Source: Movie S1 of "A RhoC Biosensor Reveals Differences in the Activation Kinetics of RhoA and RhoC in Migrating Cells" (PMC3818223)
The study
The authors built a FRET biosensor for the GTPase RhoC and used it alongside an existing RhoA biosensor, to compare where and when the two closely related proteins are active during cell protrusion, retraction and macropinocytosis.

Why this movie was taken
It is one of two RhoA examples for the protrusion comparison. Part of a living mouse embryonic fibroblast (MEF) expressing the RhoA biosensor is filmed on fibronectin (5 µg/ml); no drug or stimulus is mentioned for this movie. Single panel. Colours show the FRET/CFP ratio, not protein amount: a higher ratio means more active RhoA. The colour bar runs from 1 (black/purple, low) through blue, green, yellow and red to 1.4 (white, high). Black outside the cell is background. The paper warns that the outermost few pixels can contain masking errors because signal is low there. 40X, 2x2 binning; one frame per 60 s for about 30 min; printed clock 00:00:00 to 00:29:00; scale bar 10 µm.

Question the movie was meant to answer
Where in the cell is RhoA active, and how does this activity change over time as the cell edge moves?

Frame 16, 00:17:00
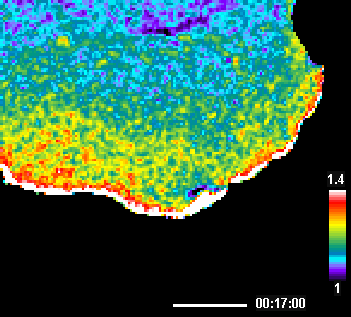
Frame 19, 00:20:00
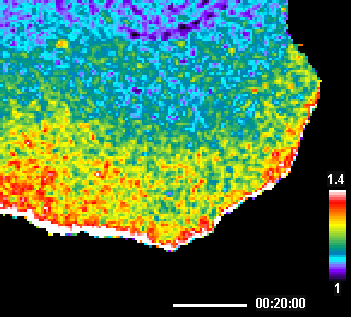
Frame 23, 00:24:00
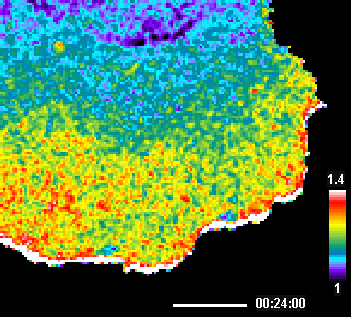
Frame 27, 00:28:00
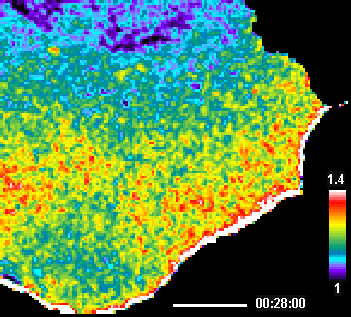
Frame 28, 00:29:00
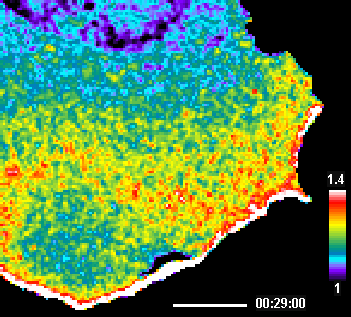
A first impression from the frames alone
A low-RhoA patch develops behind the leading tip about 3-4 min before the tip partly withdraws. Seen: lower ratio begins to appear at 25-26 min, becomes a patch about 10 µm across by 28 min and persists at 29 min when both sides of the tip pull back 1-2 µm. The rim stays active, and lamella toward the stalled corner becomes more active. Global bleaching would not give opposite local changes. Inference: a local GAP or Rac-dominated domain may form in mature lamella, or the lamella may thicken before withdrawal. Its order makes it a candidate early sign of the switch, but there is only one event at the end of the movie.

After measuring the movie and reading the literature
Low RhoA-signal patch behind an advancing cell tip
In one mouse fibroblast, a patch about 13 micrometres wide behind the advancing tip lost 7% of its RhoA signal. The loss began during fast forward movement; whether it is a true RhoA change or local thickening is untested, and one event cannot make it a warning of retraction.

One late event in one cell is all the evidence, and its cause cannot be tested here: the movie has no intensity, DIC, volume or inactive-sensor channel.

The patch itself is real. Behind the leading tip the RhoA FRET ratio fell from 1.242 in frame 24 to 1.152 in frame 28, about 7%, in a region already inside the cell. The low area was at most 2.8 µm2 in frames 15-24, then 27, 96, 137 and 150 µm2 in frames 25-28. The rim stayed high and the corner and middle lamella rose slightly, which rules out bleaching.

The proposed meaning is not supported. The patch appeared during the second-fastest local advance of 27 intervals (2.45 µm/min), and the edge advanced for two more intervals before a one-interval pullback of about 1.2 µm that involved 39% of the measured edge. The tip nearly touched the movie border one frame earlier. Some facts lean the other way: an earlier low patch (frames 5-7) also coincided with local edge pullback, so in these columns all three negative intervals had a patch present. But that patch had no clear lead, and pullbacks elsewhere had none in the scored zone. None of S2-S5 showed a patch preceding withdrawal.

What could lower the ratio? Patch pixel noise fell from 0.028 to 0.021 while middle and corner were unchanged, which would mean about 50% more light if photon noise dominates. The colour map does not cause this. Dark rim crescents in frames 27-28 suggest ruffling, and strongly raised structures in S5 read low. Against thickening: noise had not fallen at onset, the left region's noise also fell slightly, S2 shows almost no ratio-noise link, and only two of five fast advances were followed by a patch. Before frame 24, ratio correlated positively with recent velocity, which counts against both thickening after advance and a protrusion-linked RhoA dip.

A true RhoA fall during protrusion remains the main rival and could coexist with thickening. Low Rho during strong protrusion is published, nearest in PMC4766498; published retractions follow rising Rho. Thin-lamella ratios are sensitive to background and thickness.

The paper does not describe the patch: Figure 2A appears to precede it and Figure 3 stops 4.6 µm from the edge. What remains new is only the spontaneous, local form of the fall. Repeated bursts imaged with a volume marker and an inactive sensor would settle it.

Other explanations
A. Genuine local RhoA decrease with fast protrusion, Rac or GAP driven (about 35%; mechanism untested). For: onset at a burst; PMC4766498, PMC10724141 and PMC11378911 report low Rho in protrusion. Against: only 2 of 5 fast advances had a patch; positive ratio-velocity correlation before frame 24; more light is suggested.

B. Early sign of the switch to withdrawal (about 10%). For: 3 min from first low frame to the pulled-back frame; and in columns 20-50 all three intervals of negative mean velocity (frames 5, 7, 27: -0.53, -0.12, -1.23) occurred while one of the two low patches was present. Against: the first patch appeared at about frame 5 together with the pullback, so the lead was about 0 rather than 3 min, and the edge later resumed advance; pullbacks elsewhere at frames 14-15, 17-18 and 22-23 (19-28% of edge beyond 0.5 µm/min) occurred with no patch in the scored tip zone (<=2.8 µm2), though that zone was not matched to each pullback site; published Rho rises before retraction; lag curves in S1 are flat (0.30-0.40). The test needed, repeated events with lag, has too few events here.

C. Early macropinocytic or dorsal ruffle event (sub-case of thickening, within the 45%). For: the frames 5-7 patch (box mean 1.12 to 1.06, noise also down) preceded a small persistent bright spot, as in S5. Against: no vesicle before the film ends.

D. Misalignment or other processing error (about 10%). Against: local, four consecutive frames, no repeated frame; missing clock minutes are 6 and 12 only. Channel alignment itself cannot be checked.

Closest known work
Nearest: PMC4766498 (opened, passages). Fibroblasts on fibronectin with a RhoA FRET sensor; PDGF protrusion rapidly inhibits RhoA throughout the cell, which reappears at the edge during stalling. Same: low RhoA with strong protrusion. Left as new: only that the fall here was spontaneous and confined to a 13 µm patch behind a still-active rim, in one event.
PMC11378911 (opened, passages): Rho absent in protrusions and rising before retraction, the opposite order to the proposed precursor.
PMC10724141 (opened, passages): Rho depleted in protrusion; uses a volume marker because volume changes alter its TIRF signal.
PMC8942371 (opened, passages): Rac1 nadirs at maximal protrusion speed; high RhoA precedes retraction.
PMC8418531 (opened, passages): background and thickness create false ratio gradients in thin lamella.
PMC2603592 (opened, passages): RhoA gradient opposite to migration, whole-cell scale.
PMC7380942 (abstract only): Rac/Rho oscillations at the front.

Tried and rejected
Bleaching or a global shift (unequal local changes). New territory alone (the core box was already cell at 1.24 in frame 24). Colour-map decoding as the cause of the noise change. A raw pixel SD (0.08 to 0.032) suggested a far larger noise change but included edge pixels; a high-pass estimate away from the edge replaced it. Lagged correlation as a precursor test: flat in S1, uninformative on timing. Not run: noise proxy on the S5 ring; edge scoring in S5. Cannot be run: volume marker, inactive sensor, longer film.

